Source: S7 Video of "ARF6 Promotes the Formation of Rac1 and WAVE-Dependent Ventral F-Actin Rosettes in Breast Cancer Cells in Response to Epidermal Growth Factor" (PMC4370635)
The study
The authors use human MDA-MB-231 breast adenocarcinoma cells on gelatin to ask how the small GTP-binding protein ARF6, the GTPase Rac1 and epidermal growth factor (EGF) signalling relate to actin organisation at the cell surface. They use mutant proteins, siRNA silencing, fixed-cell staining and live imaging.

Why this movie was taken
It is the live-imaging part of the EGF experiments. The cells were transiently transfected with DsRed-cortactin (shown in grey; cortactin is an F-actin-binding protein), serum-starved for 16 hours and plated on glass-bottom dishes coated with unlabelled cross-linked gelatin. No ARF6 mutant or siRNA is mentioned for this movie. Imaging is by TIRF microscopy, which shows only the thin layer of the cell next to the substrate. Single panel, one frame every 5 s; the printed clock runs from 0 to 965 s. EGF (100 ng/mL) was added directly to the medium after 1 min; a "+EGF" label marks its presence. Scale bar 10 µm.

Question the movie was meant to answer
Does the distribution of cortactin at the ventral cell surface change after EGF is added, and if so how, where and when?

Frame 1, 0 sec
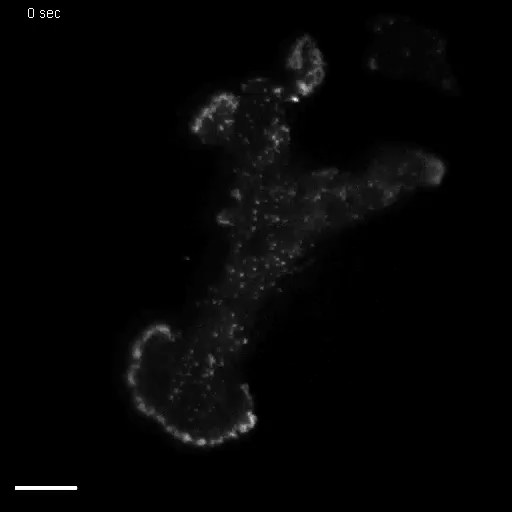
Before EGF arrives, this breast cancer cell is already polarised and building branched actin at several protrusions, despite 16 hours without serum. Cortactin binds F-actin and the Arp2/3 complex and stabilises branched networks, so DsRed-cortactin mostly reports where such networks lie against the gelatin. It forms a narrow, beaded band along the curved front of a broad lamellipodium roughly 20 µm across, with shorter bands on smaller protrusions at the opposite end. Behind the large front the lamella is nearly empty of signal, as expected if branched actin is confined to the edge.

Scattered cortactin puncta also dot the cell body and the base of the lamella. They could be endocytic or vesicle-associated actin patches, or invadopodia precursors; with unlabelled gelatin, matrix degradation cannot tell these apart. The faint neighbour probably expresses less reporter or adheres less closely, since TIRF sees only the ventral layer.

In other work, EGF receptor signalling activates Rac1, which drives Arp2/3 through the WAVE complex, and Src-family kinases, which phosphorylate cortactin; ARF6 helps control Rac1 and membrane traffic. EGF at 1 min will test whether cortactin stays at these edges and puncta or is redistributed. The existing rim means any response must be judged against substantial basal protrusive activity.

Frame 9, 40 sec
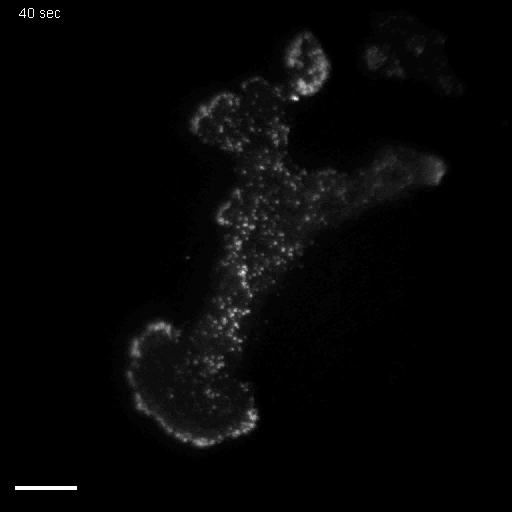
Before EGF is added, the cell is already assembling more cortactin-rich actin patches on its ventral surface. Puncta become progressively denser and brighter beneath the cell body, where their number rises by more than half in 40 s, and in the neck leading to the large lamellipodium, while the arm on the opposite side stays mostly diffuse. Individual patches assemble and disassemble within tens of seconds, as endocytic actin does in other cells, but invadopodia precursors remain possible.

The large lamellipodium keeps its cortactin rim but advances no more than about 1 µm, so branched actin there is probably turning over against retrograde flow or retraction. Near its left flank the rim thins locally. Elsewhere, a small side protrusion builds a clearer cortactin arc, and the rounded upper protrusion fills with signal while expanding by about 0.5 µm, so growth of that lobe is under way without EGF.

Because the neighbour also gains signal, part of the rise could come from a focus shift or closer adhesion. Either way, neither more puncta nor growth of the upper lobe can alone be the mark of an EGF response.

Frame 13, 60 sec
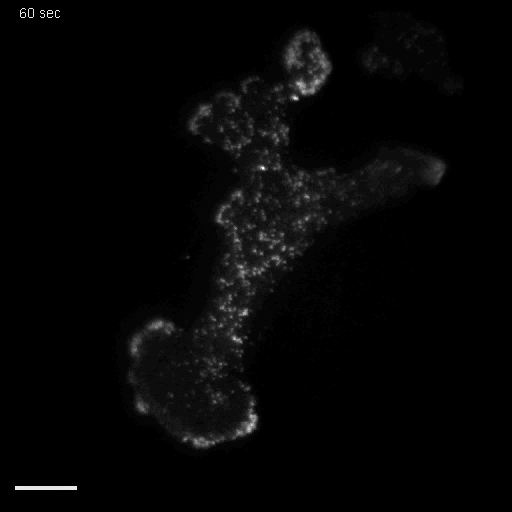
The starved cell is now breaking its large continuous lamellipodial rim into separate branched-actin segments, and it does so without EGF: the clock reads 60 s, but no "+EGF" label has appeared. Cortactin fades progressively along the left and lower-left margin, leaving an upper arc, a small flank patch and a strong band at the front and opposite corner. The edge hardly moves, so Arp2/3 activity has probably dropped locally, letting the network disassemble faster than it is rebuilt. Local lifting of the edge out of the TIRF layer could also contribute; the dimming neighbour hints at a small focus change, but that would not explain why one stretch fades while adjacent ones persist.

Beneath the cell body and neck, cortactin patches rearrange within 20 s while staying numerous, supporting rapid turnover for many of them. A bright spot at the base of the upper lobe lasts throughout, so they are not all alike. Patchy rim loss is therefore part of the baseline.

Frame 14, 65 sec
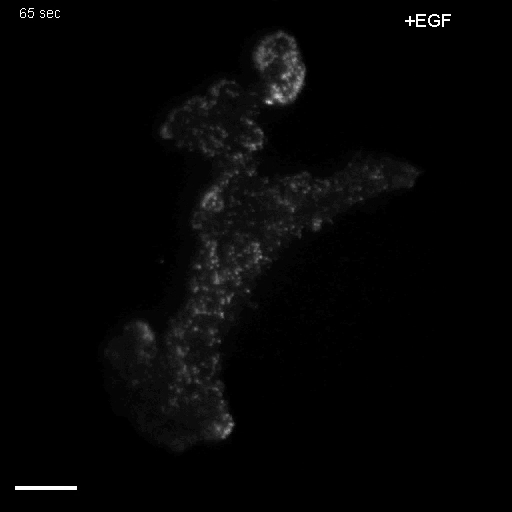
EGF has just been added, but this step cannot yet be read as its effect. The whole cell and a nearby speck of debris jump about 4 µm together, so the dish moved rather than the cell migrating, and the neighbour drops out of view, pointing to altered focus or TIRF depth.

Once that shift is discounted, the cell's outline is broadly the same, yet its cortactin has been rearranged. The large lamellipodium loses nearly all its left and front rim, keeping an inner upper arc and the opposite corner, while puncta now reach further along its base and right side. One side protrusion trades its edge arc for a puncta-filled patch, a small focus appears under the arm, and the upper lobe stays bright.

Because this loss is uneven, focus alone is unlikely to explain it. More time than the clock's 5 s has probably passed: the ventral puncta are as thoroughly replaced as they normally are over about a minute, and the upper lobe has grown 0.3–0.7 µm, as much as it usually does in 20–60 s. Rim disassembly, already under way before EGF, could have continued during such an unrecorded pause. The rearrangement may therefore mix baseline change with the first moments of EGF, and times after EGF are uncertain by up to about a minute.

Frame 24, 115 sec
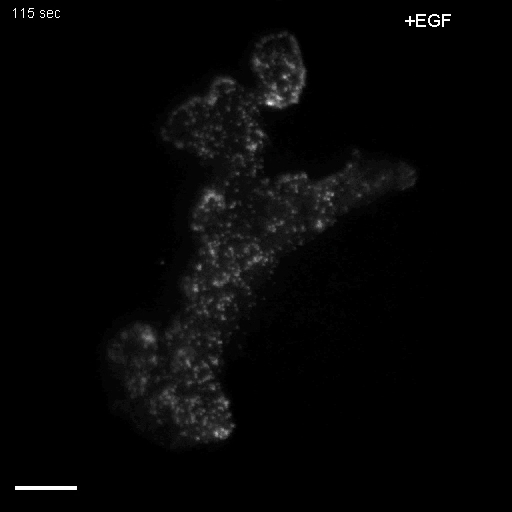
About 50 s into EGF by the clock, the cell is spreading branched-actin assembly over more of its ventral surface as discrete patches. Cortactin puncta progressively colonise the outer lamella of the large lamellipodium and become over a third more numerous along the arm, most clearly from about 90 s, while their number beneath the cell body barely changes. The lamellipodium's outer front stays dim and does not advance. In the upper lobe, dense mottled signal resolves into separate puncta and a thin rim.

The cell also rebuilds some edges: the left-pointing protrusion and its small bulge gain a finer cortactin arc, and the side protrusion's patch becomes a brighter curved crest. The arm's tip, by contrast, loses puncta and stays diffuse.

This timing suits an early EGF response; in other carcinoma cells, EGF triggers actin polymerisation within about a minute. The puncta could be actin at sites of receptor endocytosis or new adhesive structures, but neither is identified here. Because puncta were increasing before EGF, their spread into the lamella and arm is more suggestive than their number, though these regions settling closer to the gelatin could contribute.

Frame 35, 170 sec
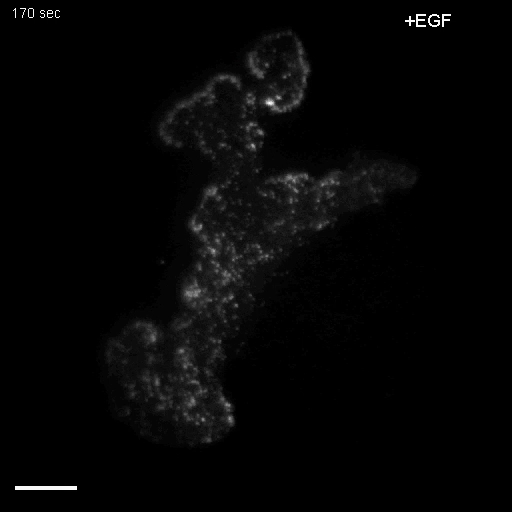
About 110 s into EGF, the cell is building branched actin in two ways: as edge rims on its upper protrusions and as a first compact ventral cluster. The left-pointing protrusion and its bulge join their separate arcs into one cortactin rim, nearly continuous from about 150 s, and its tip brightens. In the upper lobe the rim stands out mainly because most interior puncta disappear, not because it brightens. These edges push out only about 0.5–1 µm, so assembly probably outpaces retrograde flow only slightly. Rac1–WAVE–Arp2/3 signalling would fit, but Rac1 is not measured here. Competition for a limited pool of actin regulators could explain the puncta loss.

On the neck's flank, cortactin condenses from about 120–135 s into a bright mass about 3.5–4 µm across that persists to 170 s. The neck already held a band of separate puncta before EGF, but no such compact assembly, so this is a new kind of structure and a second candidate EGF response.

The response is local. The side protrusion swaps its crest for a thinner, patchy margin, and the arm's base gains an edge band. The large lamellipodium has not rebuilt its front rim and its puncta become sparser by 170 s, so their earlier spread looks transient.

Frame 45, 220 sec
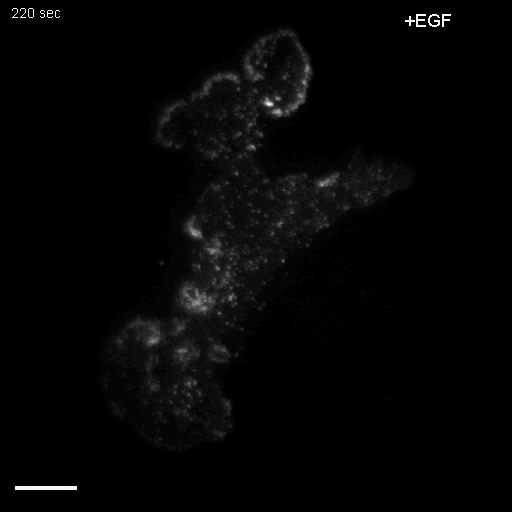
About 160 s into EGF, the cell is gathering ventral branched actin into a few rosette-like assemblies while many scattered puncta disappear. The cluster on the neck's flank expands from roughly 4 to 6 µm and develops a hollow, mottled centre by 220 s, and near the base of the large lamellipodium a ring about 3 µm across appears beside a second small cluster. They resemble the ventral cortactin rosettes that cells of this line make when they express the ARF6 mutant T157N, which also open from clusters into rings. Outward assembly with disassembly behind it could make these shapes; in other cells ventral actin waves depend on Arp2/3 and probably PI3K–Rac1 [PMC3206032]. Neither ARF6 nor Rac1 is reported here, and matrix degradation is not shown, so they cannot be called invadopodia. Their absence before EGF makes them a plausible EGF response.

The edges remodel locally too. The side protrusion briefly completes its rim near 180–185 s, then keeps cortactin mainly at its lower corner; along the arm, the band at the base fades as a spot further out strengthens. The upper lobe holds its rim and expands slightly, but the left-pointing protrusion's rim splits into two arcs again, so peripheral recruitment is not uniformly sustained. The large lamellipodium keeps losing puncta and much of its corner band.

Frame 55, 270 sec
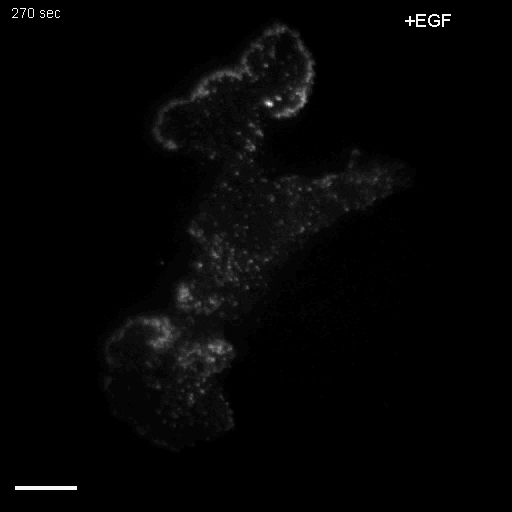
About 210 s into EGF, the cell is expanding and remodelling its ventral actin rosettes while reinforcing branched actin along its upper protrusions. The neck-flank rosette clears its centre and opens into a C, its long axis growing from about 6 to 8 µm by 265 s before it starts to fragment. Centre and margin therefore change together, as expected if assembly moves outward and disassembly follows, although the spread is short. At the base of the large lamellipodium, the small ring and its neighbour fuse by 245 s into a mass about 8 by 4 µm and push a cortactin-rich bulge 1–2 µm outward by about 255 s.

The left-pointing protrusion and its bulge rejoin their cortactin arcs, and by 270 s the band runs almost unbroken into the upper lobe's rim. These edges advance about 0.5–1 µm as puncta behind them thin out. The earlier split was thus a brief lapse. Without an untreated control EGF remains only the probable cause, more so for the left-pointing protrusion than for the lobe, which was already expanding before EGF.

The lamellipodium's upper arc thickens and extends down the left margin, while the side protrusion and arm lose their bands, so assembly is still redistributed site by site.

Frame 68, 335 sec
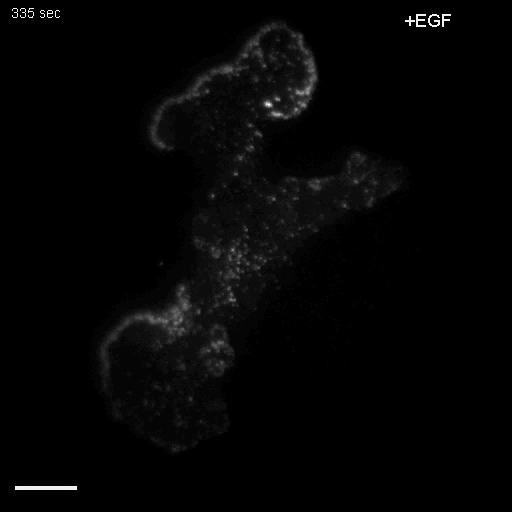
About 275 s into EGF, the cell is rebuilding a branched-actin rim on the large lamellipodium, the protrusion that had lagged behind the others. Cortactin strengthens outward from the upper arc and down the left margin, forming a continuous band by about 300–315 s while that edge advances roughly 1–1.5 µm by 335 s. This sideways spread suggests self-reinforcing Rac1–WAVE–Arp2/3 activity, as in lateral edge waves of other cells. The lower front stays weak, so recruitment remains local. The left-pointing protrusion and its bulge, by contrast, keep their joined rim, which becomes smoother.

Ventral rosettes stay prominent. The cortactin-rich bulge at the lamellipodium's base reorganises into an oval rosette about 8 by 4–5 µm with two dimmer compartments ringed by cortactin, while many puncta around it disappear. The arc's thick inner hook spreads into a mottled cluster about 6 µm long that meets the shrinking neck-flank rosette by 325–335 s. That rosette has thus lasted about 3.5 minutes. Near the arm's tip, a small projection widens into a cortactin-edged lobe. Peripheral assembly is rising, but alongside ventral rosettes rather than in place of them.

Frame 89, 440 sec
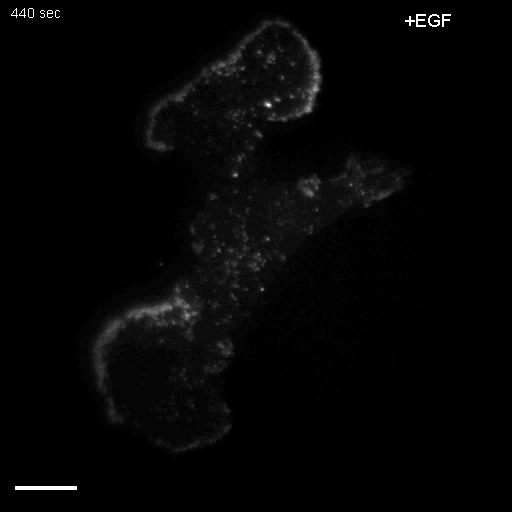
About 380 s into EGF, the cell is widening and extending the branched-actin rim of its large lamellipodium. From about 360 s the cortactin band thickens slightly, and it lengthens toward the lower-left corner as that margin advances roughly 1–2 µm. A broader band means filaments persist farther behind the edge, so assembly is probably outpacing disassembly, perhaps aided by cortactin stabilising branches. The lower front, which had lagged, flickers at about 390–405 s and carries a thin rim by 440 s, although a gap remains at the lower-left corner.

The upper protrusions fill the notch between bulge and lobe, so their joined rim now runs almost straight, with puncta behind it.

Ventral rosettes keep turning over: the one at the lamellipodium's base splits into two smaller clusters by about 405 s, while the mottled cluster behind the neck end of the upper arc persists at 7–8 µm long. A new rosette forms on the arm, growing from a spot of about 3 µm to a mottled ring of about 4 µm. Body puncta hold steady in number. The bright spot in the upper lobe persists, unlike typical short-lived endocytic actin. Peripheral recruitment thus strengthens without replacing ventral actin.

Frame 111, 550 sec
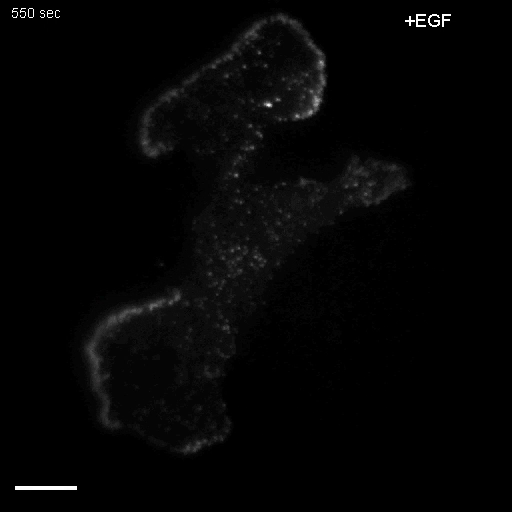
About 490 s into EGF, the cell is keeping its branched-actin rims while dissolving its ventral rosettes. The arm's rosette brightens around 460 s as a ring, opens into a C, then shrinks from about 495 s to a small edge spot by 530 s; the cluster behind the lamellipodium's upper arc disperses by about 475 s, and the two small rings at its base break up by about 530–545 s. Single puncta remain, becoming more evenly scattered toward the arm. Each rosette has lasted about 3–5 minutes, which fits ventral actin waves (about 7 minutes on average in another cell line) better than mature invadopodia, which are smaller and last more than 30 minutes [PMC3206032].

The large lamellipodium advances its left margin by roughly 1 µm while its band there narrows slightly but stays broad at the lower-left corner. Disassembly behind the edge probably balances assembly again along the margin, less so at the corner. The upper protrusions also push out about 1 µm behind thin, beaded rims. The lamellipodium's lower front remains discontinuous, concentrating cortactin at its corner, so edge recruitment is sustained but still local.

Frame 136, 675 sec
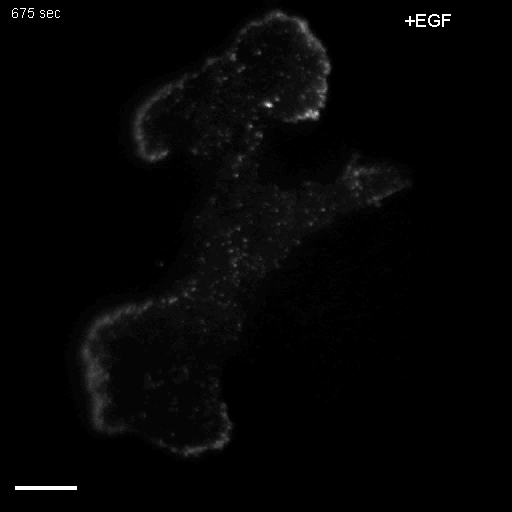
About 615 s into EGF, the cell is sustaining protrusion at opposite ends while restricting branched actin more tightly to each front. The left-pointing protrusion and upper lobe each advance roughly 1 µm behind cortactin rims. From about 610 s, the rim joining them thins and lags, reopening the notch and leaving two fronts. EGF added to the bath gives no lasting direction, so several Rac1–Arp2/3 zones could compete without one winning.

The large lamellipodium's left margin also advances about 1 µm. Its band becomes patchily broader from about 610 s, mainly toward the lower-left corner, suggesting that band width follows the local assembly–disassembly balance. The neck end of its upper arc breaks into puncta, while the opposite corner extends its rim up the flank by 635 s; the lower-front gap persists. No new large rosette forms.

Most body puncta keep rearranging and the arm's tip loses patches. However, about four puncta along the upper neck stay in place throughout, like the upper lobe's bright spot, suggesting a second, stable class of ventral actin site, perhaps adhesive or invadopodial.

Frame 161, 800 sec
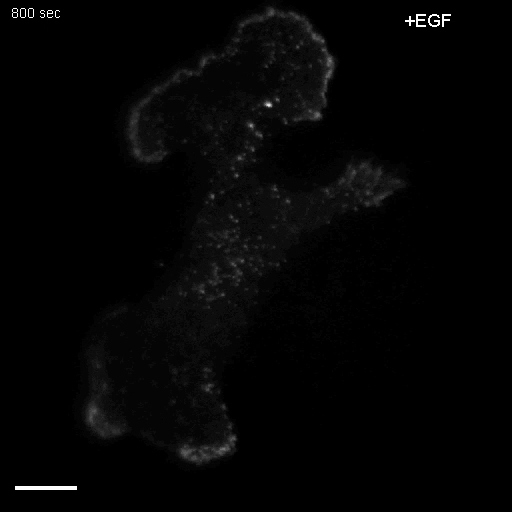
About 740 s into EGF, the cell is dismantling the branched-actin rim along one side of its large lamellipodium while keeping both corners active. Cortactin disappears directionally: the neck end of the upper arc shortens first, the arc fades by about 760 s, and the left margin follows by 800 s. The lower-left corner persists and advances about 1 µm, while the opposite corner broadens into a mottled band and pushes out about 1–1.5 µm. The long front is thus resolving into two smaller protrusive zones, probably through local loss of Rac1–Arp2/3 activity. Local lifting out of the TIRF layer remains possible, but bleaching or general defocus would not spare the corners and upper rims.

With EGF still present, this loss shows that recruitment is not permanent even where it was strong: this rim lasted only about 7–8 minutes. The upper protrusions keep most of theirs and advance up to 1 µm, but the upper lobe's lower corner, its brightest stretch until then, dims and stops advancing from about 735 s.

Body puncta concentrate toward the lamellipodium's base, and patches fill the arm's tip, while the neck puncta and upper lobe's bright spot still persist.

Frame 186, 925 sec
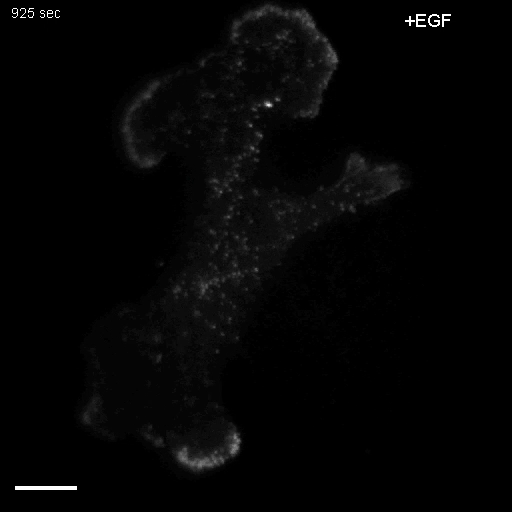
About 865 s into EGF, the cell is concentrating branched-actin assembly at one corner of its large lamellipodium while the other weakens. The lower-left corner loses most of its cortactin, mainly by about 860 s, without clearly retracting. The opposite corner turns its mottled band into a bright crescent around a cleared interior and advances roughly 1–1.5 µm. Rac1–Arp2/3 activity has probably become biased toward this zone, perhaps through competition for shared regulators. A weak patch returns on the intervening front by 925 s, so the losing front is not fully shut down.

The upper protrusions each advance up to 1 µm at their outer fronts as the rim between them fades further, leaving two separate fronts. The upper lobe's lower corner loses its rim by about 860 s, retracting or lifting off, before a short thin band returns there by 925 s.

Puncta spread from the body toward the lamellipodium's base and along the arm, and reappear behind the upper rims, so peripheral and ventral assembly can rise together. The arm's tip becomes smoother and extends a small projection. The upper lobe's bright spot still persists, supporting a distinct stable site.

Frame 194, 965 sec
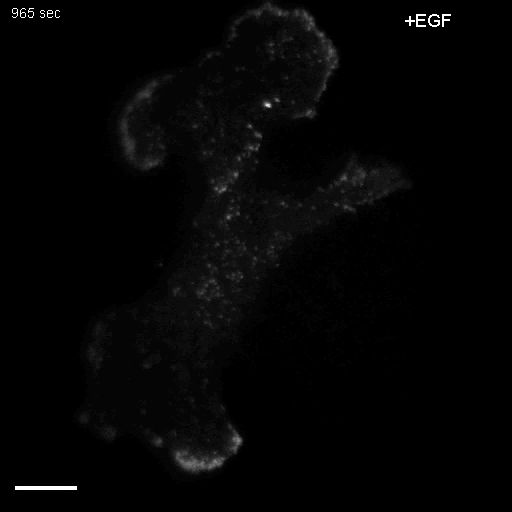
About 15 minutes into EGF, the cell is still redistributing branched actin between local sites rather than settling into one front. The large lamellipodium keeps its strongest cortactin crescent at the dominant corner, where the band fills in along the bottom and narrows up the flank with little advance. The opposite corner fades further, while a weak patch returns on the upper left margin, so competition between zones remains plausible.

The upper lobe thins its flank rim to a fine line. The left-pointing protrusion broadens its band inward with new puncta behind it and advances about 0.5 µm, suggesting slower disassembly there. On the arm, the small projection gains an edge streak by about 945 s, then collapses to a point, so that extension was brief.

Puncta withdraw from the lamellipodium's base and group along the neck's concave margin and in the body. The upper lobe's bright spot stays fixed, as it has since before EGF, so its stability is not EGF-induced. Overall, EGF probably promotes two changes, a passing burst of ventral cortactin rosettes and local, reversible cortactin rims at protrusion edges; one cell without an untreated control cannot prove either.

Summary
Cortactin binds and stabilises Arp2/3-branched actin, so DsRed-cortactin here mainly reports where such networks lie against the gelatin. The starved cell was already active: at 0 s its large lamellipodium had a cortactin rim, which broke up by 60 s while ventral puncta increased and the upper lobe expanded. After EGF, puncta spread into the lamella and arm by 115 s. From about 120–135 s cortactin gathered into ventral rosettes up to about 8 µm across, which opened into rings or C shapes, split and dissolved by about 530–545 s, each lasting about 3–5 minutes. From about 150 s the left-pointing protrusion rebuilt its rim, and the upper protrusions' rims joined as puncta behind them thinned. The large lamellipodium rebuilt its rim only by 300–315 s, then lost most of it by 800 s, leaving one corner crescent at 965 s. After 115 s the left-pointing protrusion gained roughly 7–8 µm and the upper lobe 4–5 µm. In other cells, EGF receptor signalling drives Rac1–WAVE–Arp2/3 assembly, and ventral actin waves use Arp2/3 and probably PI3K–Rac1 [PMC3206032]. That probably operates here, but neither Rac1 nor ARF6 was measured.

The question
Partly answered. Cortactin's ventral distribution clearly changes after EGF, in overlapping steps: widespread puncta (115 s); then transient rosettes on the neck, at the lamellipodium's base, behind its upper arc and on the arm (about 120–545 s); and rims at protrusion edges, first in the upper protrusions (by 170 s, clear at 270 s) and later in the large lamellipodium (by 315 s). The rosettes disappear with EGF still present, and the rims are local and partly reversible (800–965 s).

Whether EGF causes it is less clear. The rosettes are the most distinctive change, because none is seen in the minute before EGF and they resemble those of ARF6(T157N)-expressing cells of this line. Rims and growth are weaker evidence: the cell had rims at 0 s, and the upper lobe was already expanding at least as fast before EGF. The addition also displaced the dish, perhaps altered focus, and probably hid up to about a minute of unrecorded time. This is one cell, with a one-minute baseline and no vehicle control.

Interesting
1. Several ventral rosettes, up to about 8 µm long, appeared within a minute or two of EGF, cleared their centres and broke up. The neck-flank one widened from about 6 to 8 µm as its centre emptied, so an expanding actin wave is plausible. Their turnover is well supported, their function unknown; they are larger and briefer than mature invadopodia elsewhere. Test them with Rac1 and phosphoinositide reporters, ARF6 silencing, Arp2/3 inhibition, Tks5 and fluorescent gelatin.

2. Protrusions responded out of step to EGF added to the whole bath: the upper rims preceded the large lamellipodium's by over two minutes, and the latter collapsed while most of the upper rims persisted. Local Rac1 excitability or competition for shared regulators could explain this. The asynchrony is clear; its mechanism is a guess. Image a Rac1 biosensor with cortactin, using vehicle controls and local photoactivation of Rac1.

3. A bright cortactin spot in the upper lobe persisted from before EGF to 965 s, and about four puncta along the upper neck held their places from 65 s, while most puncta rearranged within tens of seconds. These could be adhesive sites or invadopodia, probably not single endocytic events. Their persistence is well supported, their identity unknown. Co-image Tks5, paxillin and clathrin on fluorescent gelatin.

